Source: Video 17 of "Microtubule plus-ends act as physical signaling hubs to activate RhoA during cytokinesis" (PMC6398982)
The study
The authors film dividing Drosophila S2 cells, flattened on concanavalin A-coated glass, by live TIRF microscopy, which shows only the part of the cell close to the glass. They study how microtubules and cytokinesis regulators relate to activity at the cell cortex after anaphase onset.

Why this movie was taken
It is a drug wash-in test of Polo kinase. The cell expresses Tag-RFP-T-alpha-tubulin (microtubules, red in the merge) and EGFP-Rhotekin (a reporter for active, GTP-bound RhoA, green in the merge). The Polo inhibitor BI 2536 (1 µM in the methods) is added to an anaphase cell between 01:40 and 02:51; later frames carry the label "+ BI 2536". Layout: microtubules top left, EGFP-Rhotekin top right, merge bottom left, clock (min:s) bottom right. Frames were taken at 5 s intervals; the clock runs from 00:00 to 05:11. The caption does not say whether 00:00 is anaphase onset. Scale bar 5 µm.

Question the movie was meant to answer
Does the distribution or level of the active RhoA reporter, including near microtubule ends, change or stay the same after Polo kinase is inhibited?

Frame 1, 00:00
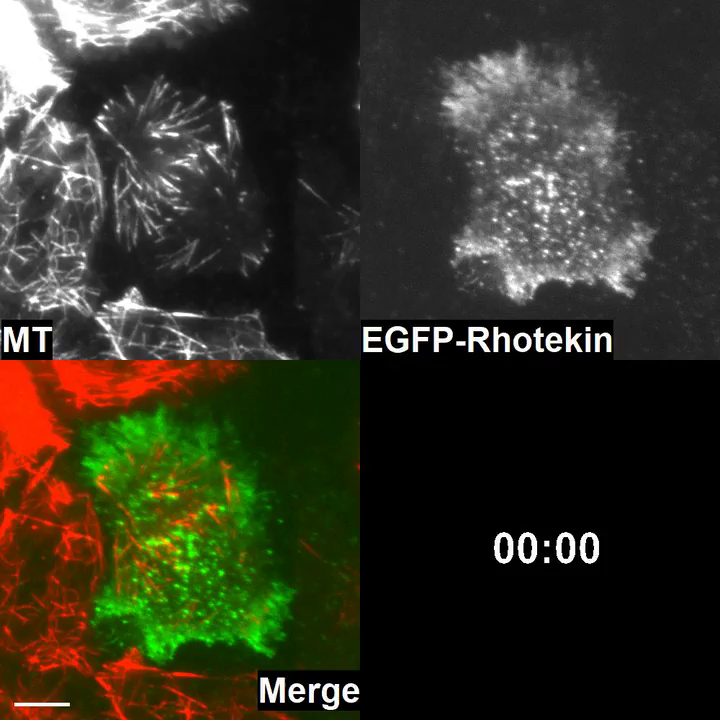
The flattened S2 cell is in anaphase, when microtubules tell the cortex where to divide. In animal cells generally, centralspindlin on microtubules helps activate the RhoGEF Ect2 (Pebble in flies), which loads RhoA (fly Rho1) with GTP to drive actin assembly and myosin II contraction. In human cells Polo-like kinase phosphorylates centralspindlin so that Ect2 can bind (PMC2680334). Fly cells, however, still furrow when Polo is missing from the midzone (PMC1894651). BI 2536 will ask whether RhoA activity, once established, needs Polo.

Before the drug, EGFP-Rhotekin marks two pools. Discrete puncta crowd the middle of the cell and partly merge, but they lie beside microtubules little more often than chance predicts. Similar puncta fade within minutes in an untreated cell of the same study and remain in a cell depleted of the centralspindlin kinesin MKLP1, so they may not report RhoA-GTP made by the spindle. The diffuse signal along the ruffled margins is as bright, and tips of the radial array and a few tips in one corner of the sparser half reach its inner edge. It is the likelier site of tip-linked RhoA activity, although folded membrane may add to it.

No deep furrow is visible, and the mid-cell puncta are not yet evidence of a division zone. The neighbours, with dense interphase-like networks, show little reporter, perhaps because they express little.

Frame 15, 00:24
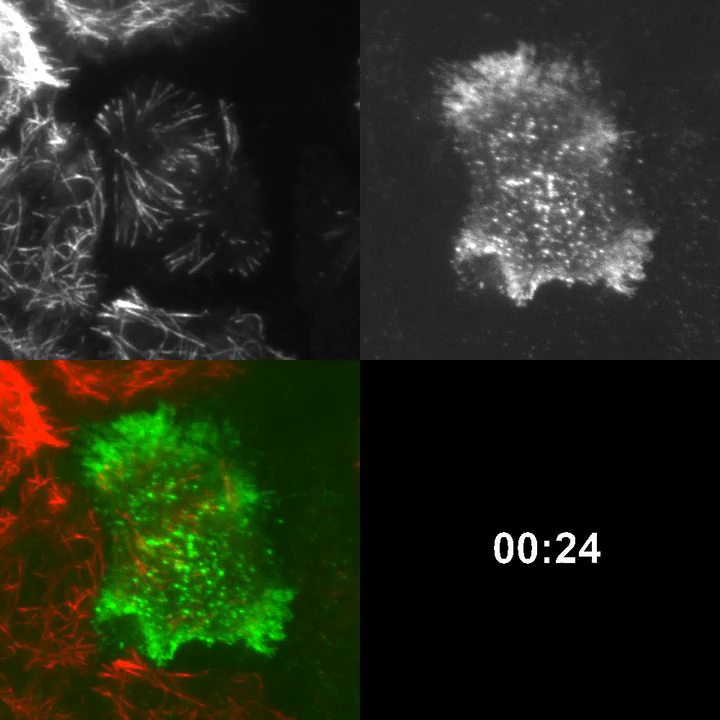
Before any drug, the cell begins to shift its reporter toward the margin while its microtubules keep remodelling. Over 24 s the diffuse Rhotekin on the ruffle beyond the radial array gains about 8%, while the mid-cell signal loses about as much. Microtubules in the array lengthen, shorten or leave the cortical layer, but its fan of tips remains. A gain at the margin while the middle fades is not what bleaching alone would give, so RhoA activity is probably building where astral tips approach the edge.

The mid-cell puncta stay in nearly the same places. They could be slowly exchanging RhoA complexes, but reporter held without RhoA-GTP would look just as stable, and their persistence does not show continued Ect2/Pebble input.

The tubulin signal falls by about a third at the end in the neighbours too, while the puncta stay equally sharp, so the tubulin illumination changed and the microtubules did not depolymerise. No clear furrow ingression is visible. This gives a baseline against which to judge BI 2536.

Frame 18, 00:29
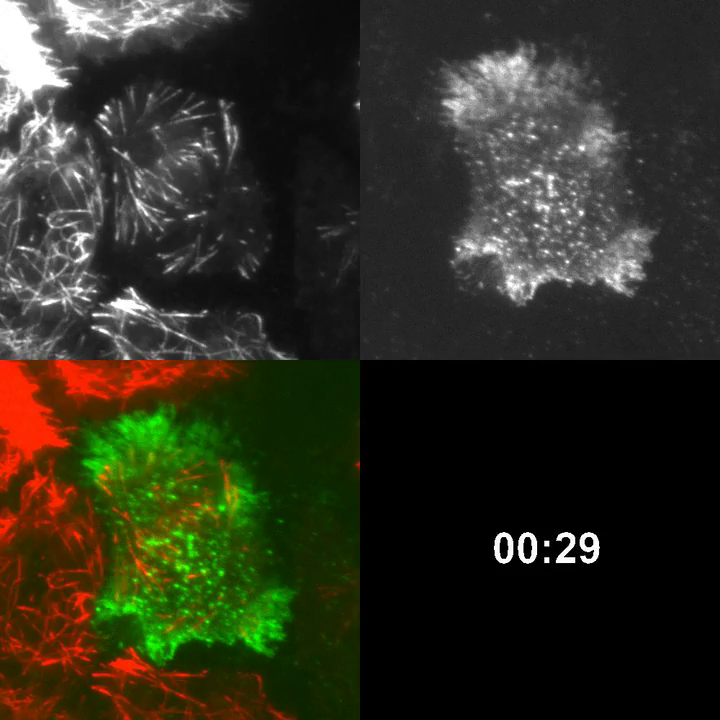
The cell keeps its pre-drug state: Rhotekin stays on the ruffled margins and in the same puncta while microtubule ends go on turning over. Tubulin brightens again in the dividing cell and in its interphase neighbours alike, with the filament layout largely kept. That supports the earlier reading that the dip at 00:24 was optical and not depolymerisation.

Within this recovered signal, a few short segments near mid-cell and in the sparser half differ in length or position. This fits plus ends growing, shrinking or moving in and out of the thin layer near the glass, although 5 s and the brightness change make individual cases uncertain. The puncta do not rearrange with them, so they do not depend on single microtubule contacts. Whether the margin signal does cannot be judged in 5 s. No furrow ingression is visible, and Polo has not yet been inhibited.

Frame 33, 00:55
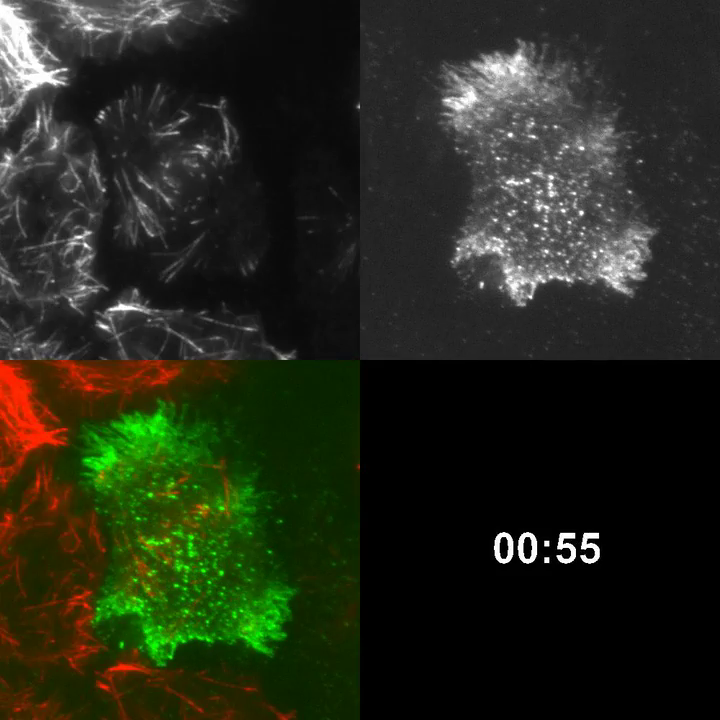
The cell keeps moving its reporter balance toward the margins without Polo inhibition. Since 00:29 the mid-cell Rhotekin has fallen by a further 13% or so, whereas the ruffle beyond the radial array and the corner of the sparser half, where microtubule tips lie, have gained about 5–10%. In an untreated cell of the same study, margin patches likewise strengthen while central puncta fade, so this is probably the normal early-anaphase course of RhoA activation near astral tips.

The merged puncta at mid-cell keep their places while segments near them and in the sparser half shorten to dots, shift or disappear. The dots are probably tips or short stretches of microtubule dipping into the thin layer near the glass. The puncta therefore do not follow individual microtubules, and their position says little about where RhoA is being activated.

The late tubulin dimming also affects the interphase neighbours, so it is not depolymerisation. The puncta look crisper through better focus, which need not mean more RhoA-GTP. The cell shows no clear furrow ingression.

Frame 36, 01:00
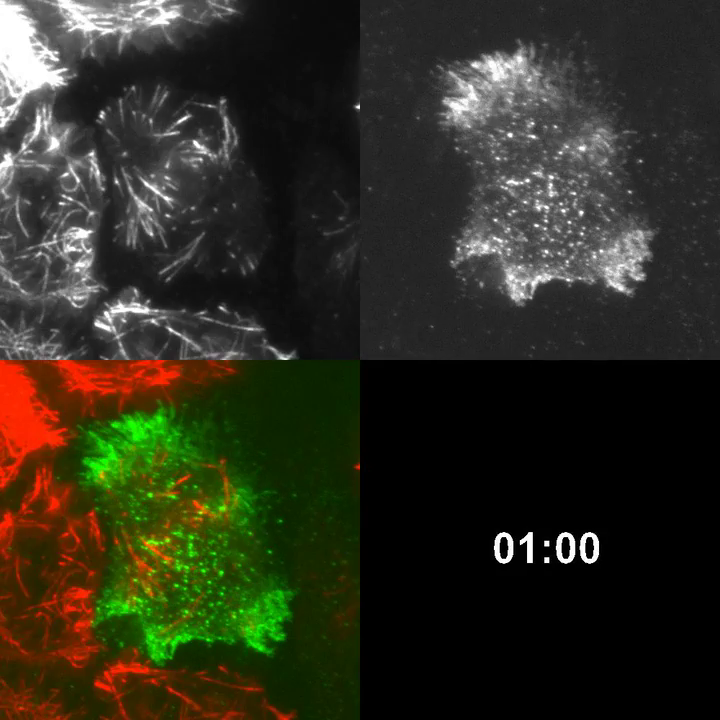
The cell holds its pre-drug state over these 5 s, with the merged Rhotekin cluster at mid-cell and the recognisable puncta around it still in place. Tubulin brightens in the dividing cell and its interphase neighbours together, so the dimming at 00:55 was optical, as suspected, and no burst of polymerisation is needed to explain the recovery.

The fan toward mid-cell and the paired segments in the sparser half persist. A faint segment beside that pair is nearly lost despite the brighter signal, so it probably shrank or lifted away from the glass. Short tips and dots nearby also differ, consistent with continuing plus-end turnover. RhoA activity shows no matching rearrangement, but 5 s is too short to tell whether the patches need renewed microtubule contact. No furrow ingression is visible.

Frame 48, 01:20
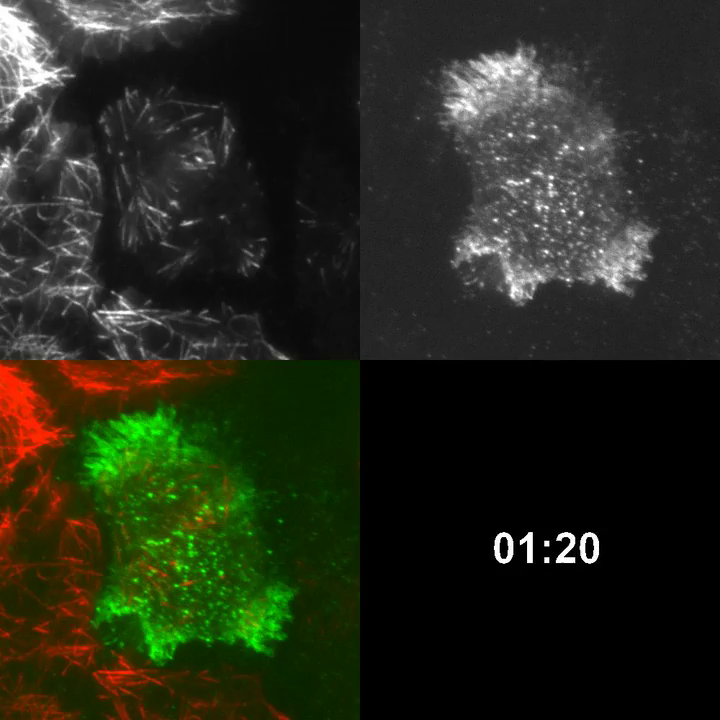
The cell sends more microtubules to one corner of its sparser half while the reporter there does not rise further. The few short tips that have been in that corner since the start become a fuller splayed group by 01:20, even though tubulin dims in the neighbours too, so this is growth or movement into the layer near the glass. The paired segments in the same half dim in step with that drop but persist, so the cell has not withdrawn them. Short segments also appear near mid-cell by 01:10 and remain visible. The splayed tips probably belong to the second aster, whose centre would lie above the TIRF layer.

This corner was already one of the brightest margins for Rhotekin, so the lack of a further rise over 10–20 s does not show that contact is ineffective; the site may already be active. The ruffle beyond the radial array also holds its raised level, while the margin beside the outer microtubule bundle weakens. The merged mid-cell puncta keep their arrangement. No clear furrow ingression is visible, and Polo is still uninhibited.

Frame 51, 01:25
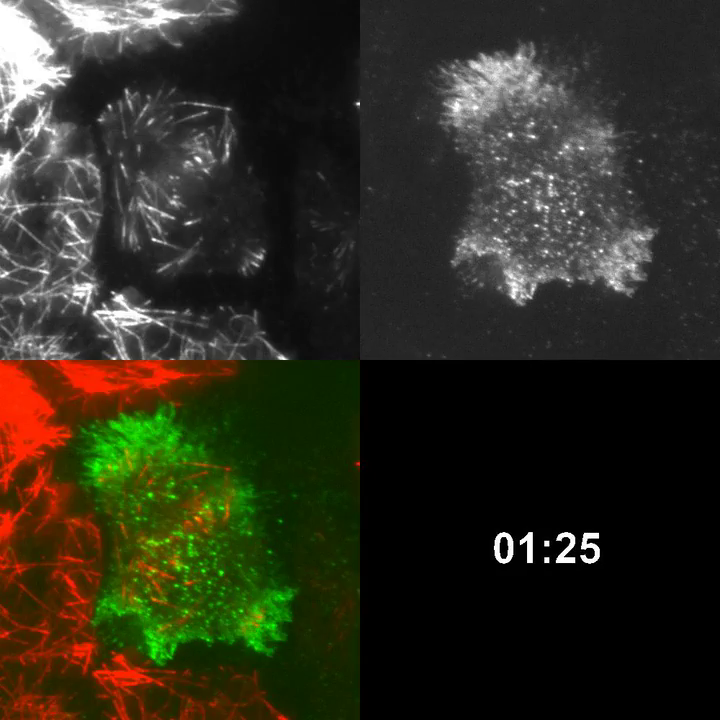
The cell holds its pre-drug pattern over these 5 s. The splayed tips at the corner of the sparser half persist through the tubulin brightening, which supports real arrival of microtubules near the glass there, and the segments beside them are plain again, so their faintness at 01:20 was dimming. The fan still reaches toward mid-cell.

Tubulin brightens in the interphase neighbours too, while the Rhotekin puncta hardly change. That points to tubulin illumination and neither to polymerisation nor to loss of RhoA activity. Margin Rhotekin holds beyond the radial array but drops by up to about 15% along the edge of the sparser half, perhaps because membrane contact there varies. A fall after BI 2536 would therefore need to be larger, sustained or shared between margins to implicate Polo. No clear furrow ingression is visible.

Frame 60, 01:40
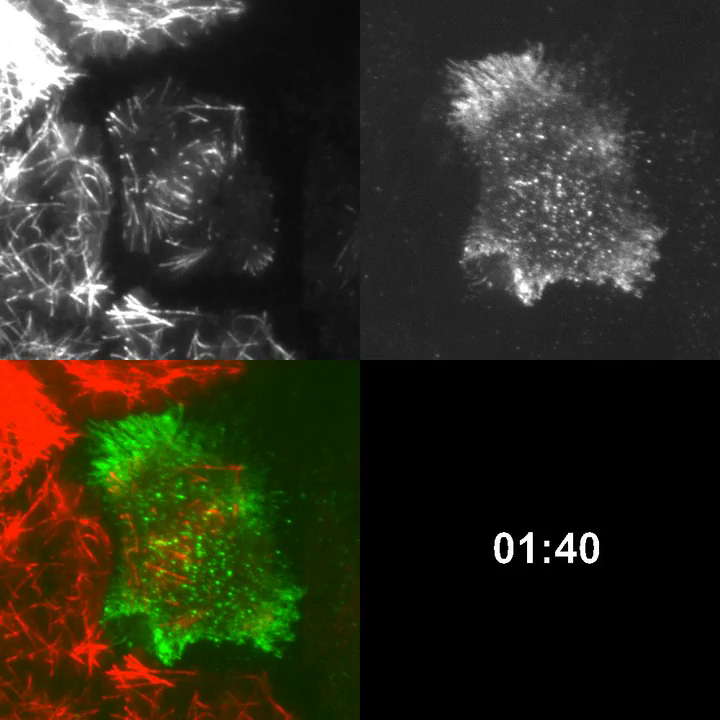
The cell reaches the last moment before the inhibitor gap with its margins enriched in active-RhoA reporter and its microtubules still engaged with the cortex. In the sparser half, the segments that have occupied the same region for over a minute gather into a small, nearly parallel bundle by 01:35. The splayed tips stay in the corner. The radial array shifts toward shorter segments and dots, but its fan toward mid-cell persists.

Rhotekin on the ruffle beyond the radial array remains about 14% brighter than at 00:00, although mid-cell signal has lost about a third over the same 100 s without any drug. The corner of the sparser half has slipped back since 01:05, so not every margin is still rising. The puncta keep their arrangement, and no distinct patch forms beside the bundle, perhaps because it does not end at the margin.

The dividing cell and its neighbours shift together, so this is stage movement, not migration or furrowing. Margin enrichment over a fading interior is the baseline for judging Polo inhibition.

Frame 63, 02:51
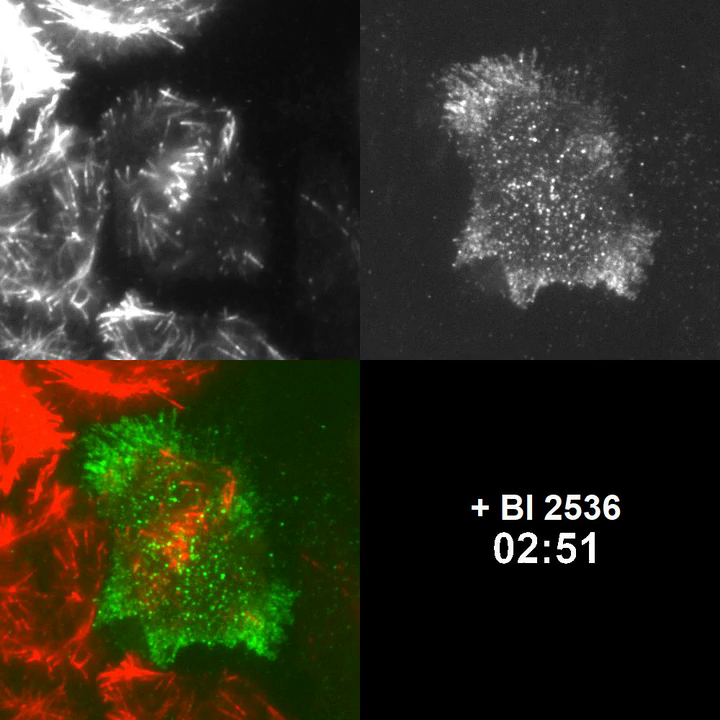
In the first frame after BI 2536, the dividing cell has already lost reporter at one margin while the rest is nearly unchanged. Diffuse Rhotekin on the ruffle beyond the radial array is about a fifth weaker than at 01:40, a larger step than this ruffle showed before the drug. The interior and the corner of the sparser half stay within a few per cent. That could be early loss of tip-linked RhoA-GTP, but the puncta are also sharper, so focus or membrane contact changed during the 71 s gap.

The radial array has lost many of its long peripheral segments, including tips that approached this ruffle, and now ends toward mid-cell in a bright arc of short, thick segments, probably bundled or clustered ends. The bundle in the sparser half is nearly gone, and the splayed corner group is reduced to a few segments. Anaphase progression, the drug or altered contact with the glass could each explain this; neighbouring networks also remodelled.

The puncta persist, but their link to RhoA-GTP is doubtful, so they do not show that RhoA activity resists Polo inhibition. The drug's arrival time is unknown, and existing phosphorylation may outlast the kinase activity. No clear furrow ingression is visible.

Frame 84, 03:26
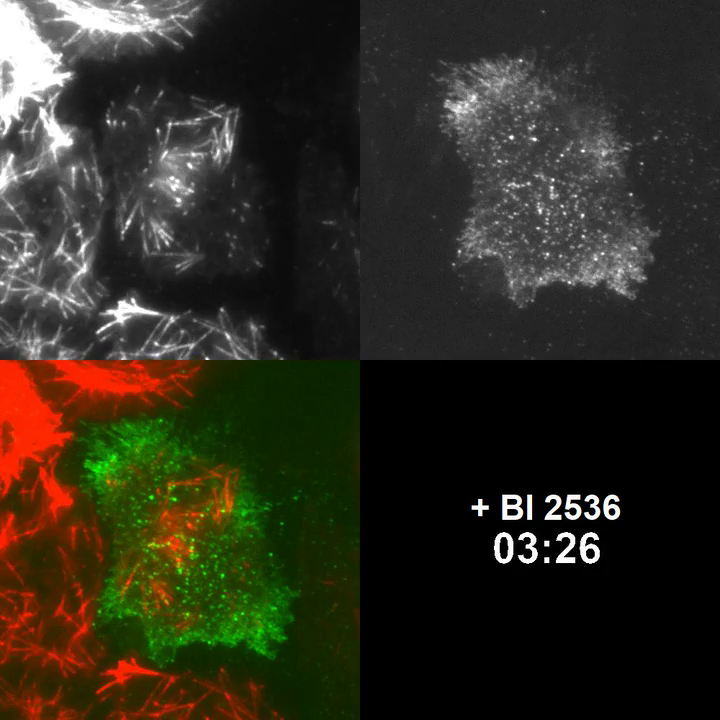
At least 35 s into BI 2536, the dividing cell is losing reporter from most of its margins while its microtubules keep growing. Diffuse Rhotekin falls by about 17–24% on the ruffle beyond the radial array and along the edge of the sparser half, against about 10% in the nearby interior. Spots outside the cell also fade, so bleaching contributes, but bleaching alone should not take more from the margin than from the interior. In an untreated cell of the same study, margin patches strengthen as the interior fades, so this probably reflects falling RhoA-GTP. The margin beside the outer microtubule bundle does not fall.

The radial aster sends longer microtubules away from mid-cell by 03:06, and a lattice of long segments builds near its outer corner. Polymerisation at the cortex is therefore not blocked. The bright mid-cell arc loosens by 03:26. In the sparser half, the corner group reduces to scattered dots, so part of the margin loss there could follow from fewer contacts.

The puncta dim but stay in nearly the same places and do not disperse with the arc, again behaving independently of microtubules. No clear furrow ingression is visible.

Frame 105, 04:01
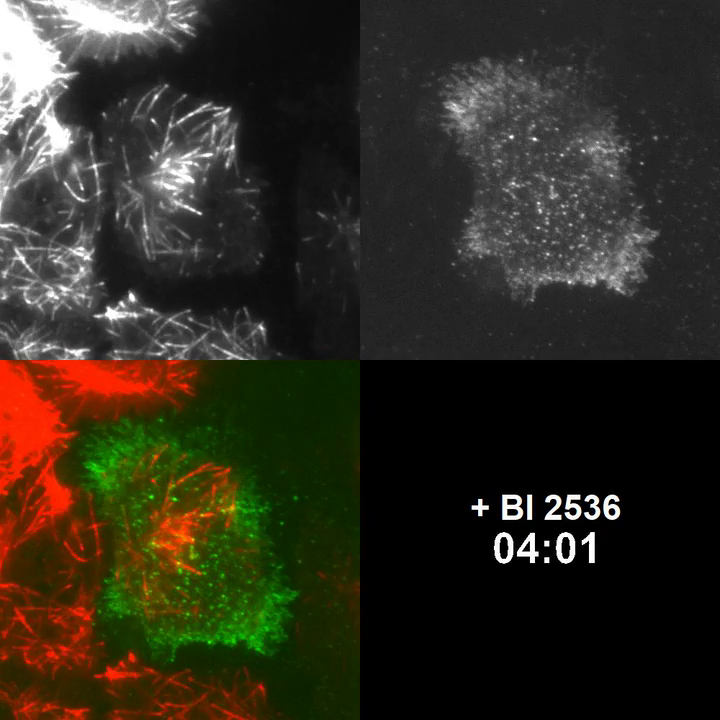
The dividing cell keeps extending its radial aster under BI 2536, while the margin it grows toward goes on losing reporter. From about 03:46, long microtubules spread toward the ruffle that had held only dots and short segments, yet diffuse Rhotekin there falls by another fifth or so, about twice the loss in the interior. Renewed approach of tips therefore does not restore the signal. This fits microtubules that reach the cortex but no longer support Ect2/Pebble activation, although the movie does not show which regulators they carry.

The loss is not uniform: the margin beside the outer microtubule bundle holds its level and now stands out more, and the corner of the sparser half changes little. The puncta dim to about the same degree as spots outside the cell, so bleaching or focus can largely account for them.

The mid-cell arc regroups into a compact fan, so its loosening at 03:26 was temporary, and no new Rhotekin focus forms beneath its tips. In the sparser half, the scattered tips dwindle to a few short segments near one edge. No clear furrow ingression is visible.

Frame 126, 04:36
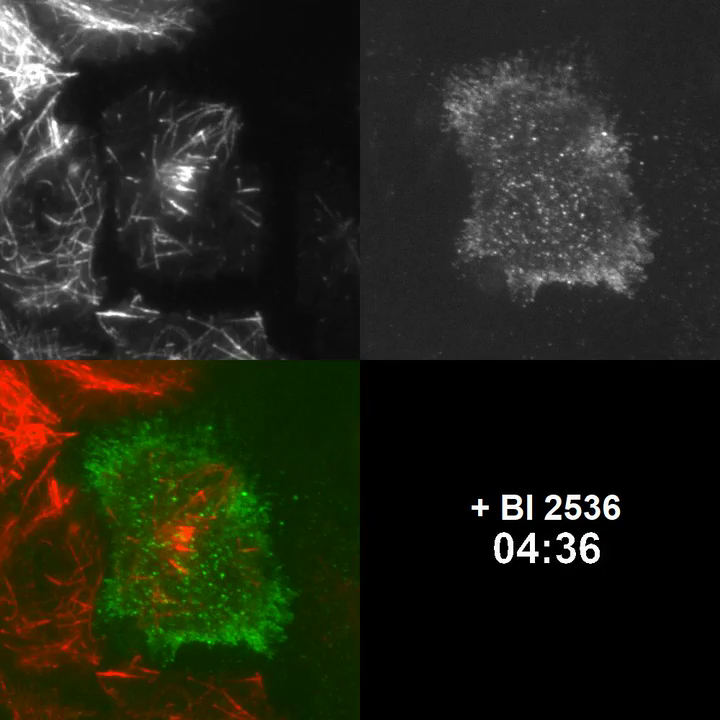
The dividing cell is still pruning and rebuilding its microtubules under BI 2536, while its margins continue to lose reporter faster than its interior. The long microtubules that the radial aster had sent toward the margin away from its curved outer bundle break up into short segments from about 04:16. This loss is already clear at 04:31, before tubulin dims everywhere, so it reflects shrinkage or lifting from the glass. The mid-cell fan tightens into a compact comb of short, thick segments, probably clustered or bundled ends. Several new tips also reach the edge of the sparser half by 04:31, so growth toward the cortex continues with the inhibitor present.

Diffuse Rhotekin on the ruffle beyond the radial array and at the corner of the sparser half drops by another 15–18%, while the interior is almost level. That selective loss is hard to explain by bleaching and fits declining RhoA-GTP at the margin. No patch intensifies under the comb or the new tips. The margin beside the outer bundle is the exception and keeps its brightness.

Most recognisable puncta persist, slightly dimmer; they show little about whether RhoA activation needs Polo. The cell shows no clear furrow ingression.

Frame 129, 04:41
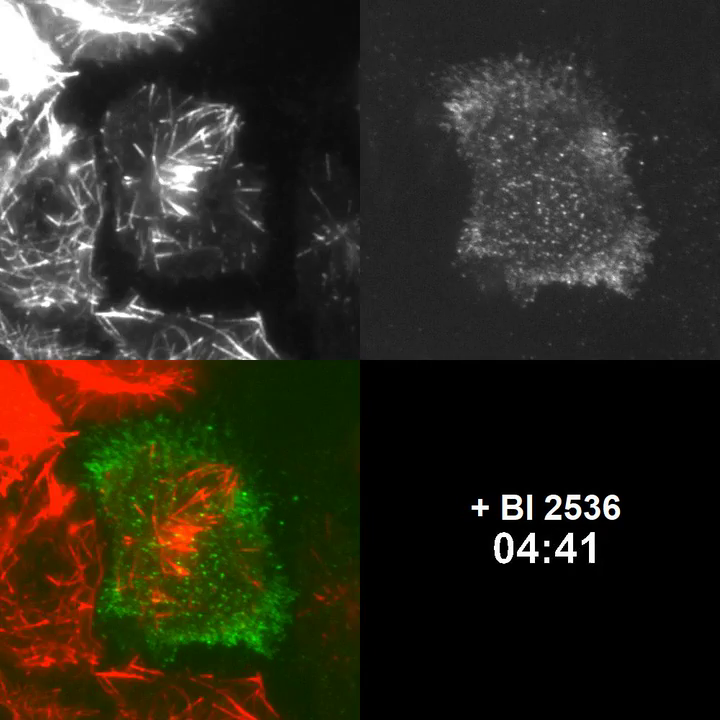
The dividing cell holds its reporter pattern through these 5 s, now at least 110 s into BI 2536: most margins are weak, the margin beside the outer microtubule bundle stays bright, and the puncta keep their places. Tubulin brightens strongly in the dividing cell and its interphase neighbours together while the puncta barely change, so tubulin illumination is a better explanation than a burst of polymerisation.

The brighter signal shows the mid-cell comb joined to longer segments that run back through the radial aster toward the curved outer bundle. The comb's isolated look at 04:36 was therefore partly dimming, and its short, thick segments are probably the clustered ends of astral microtubules. A few segments also show near the margins, but 5 s and the brightness change cannot separate growth from better visibility.

No Rhotekin patch intensifies beneath the comb, and no clear furrow ingression is visible.

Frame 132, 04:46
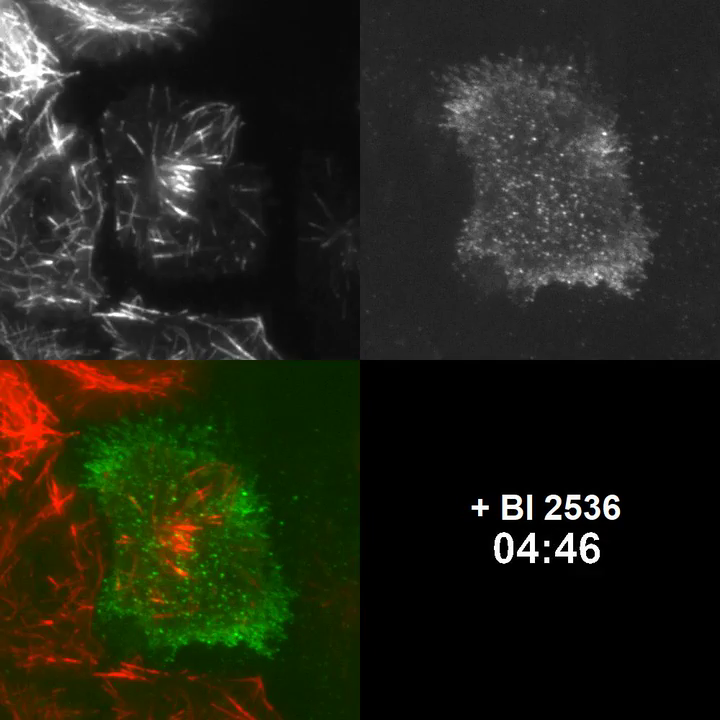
The dividing cell keeps its reporter in the same places over these 5 s, now at least 115 s into BI 2536. The puncta continue their slow fade in unchanged positions, and the margin beside the outer bundle remains the brightest edge. Tubulin dims in the dividing cell and the interphase neighbours together, so the fainter segments near the margins cannot be read as depolymerisation.

The mid-cell comb persists through this dimming and resolves into several short, roughly parallel segments. This supports clustered astral ends or small bundles held close to the cortex. A few puncta overlap its tips, including the oblique segment nearest the sparser half, but they do not clearly intensify or spread. Dense microtubule ends near the glass are thus not enough to raise the reporter here while Polo is inhibited. No clear furrow ingression is visible.

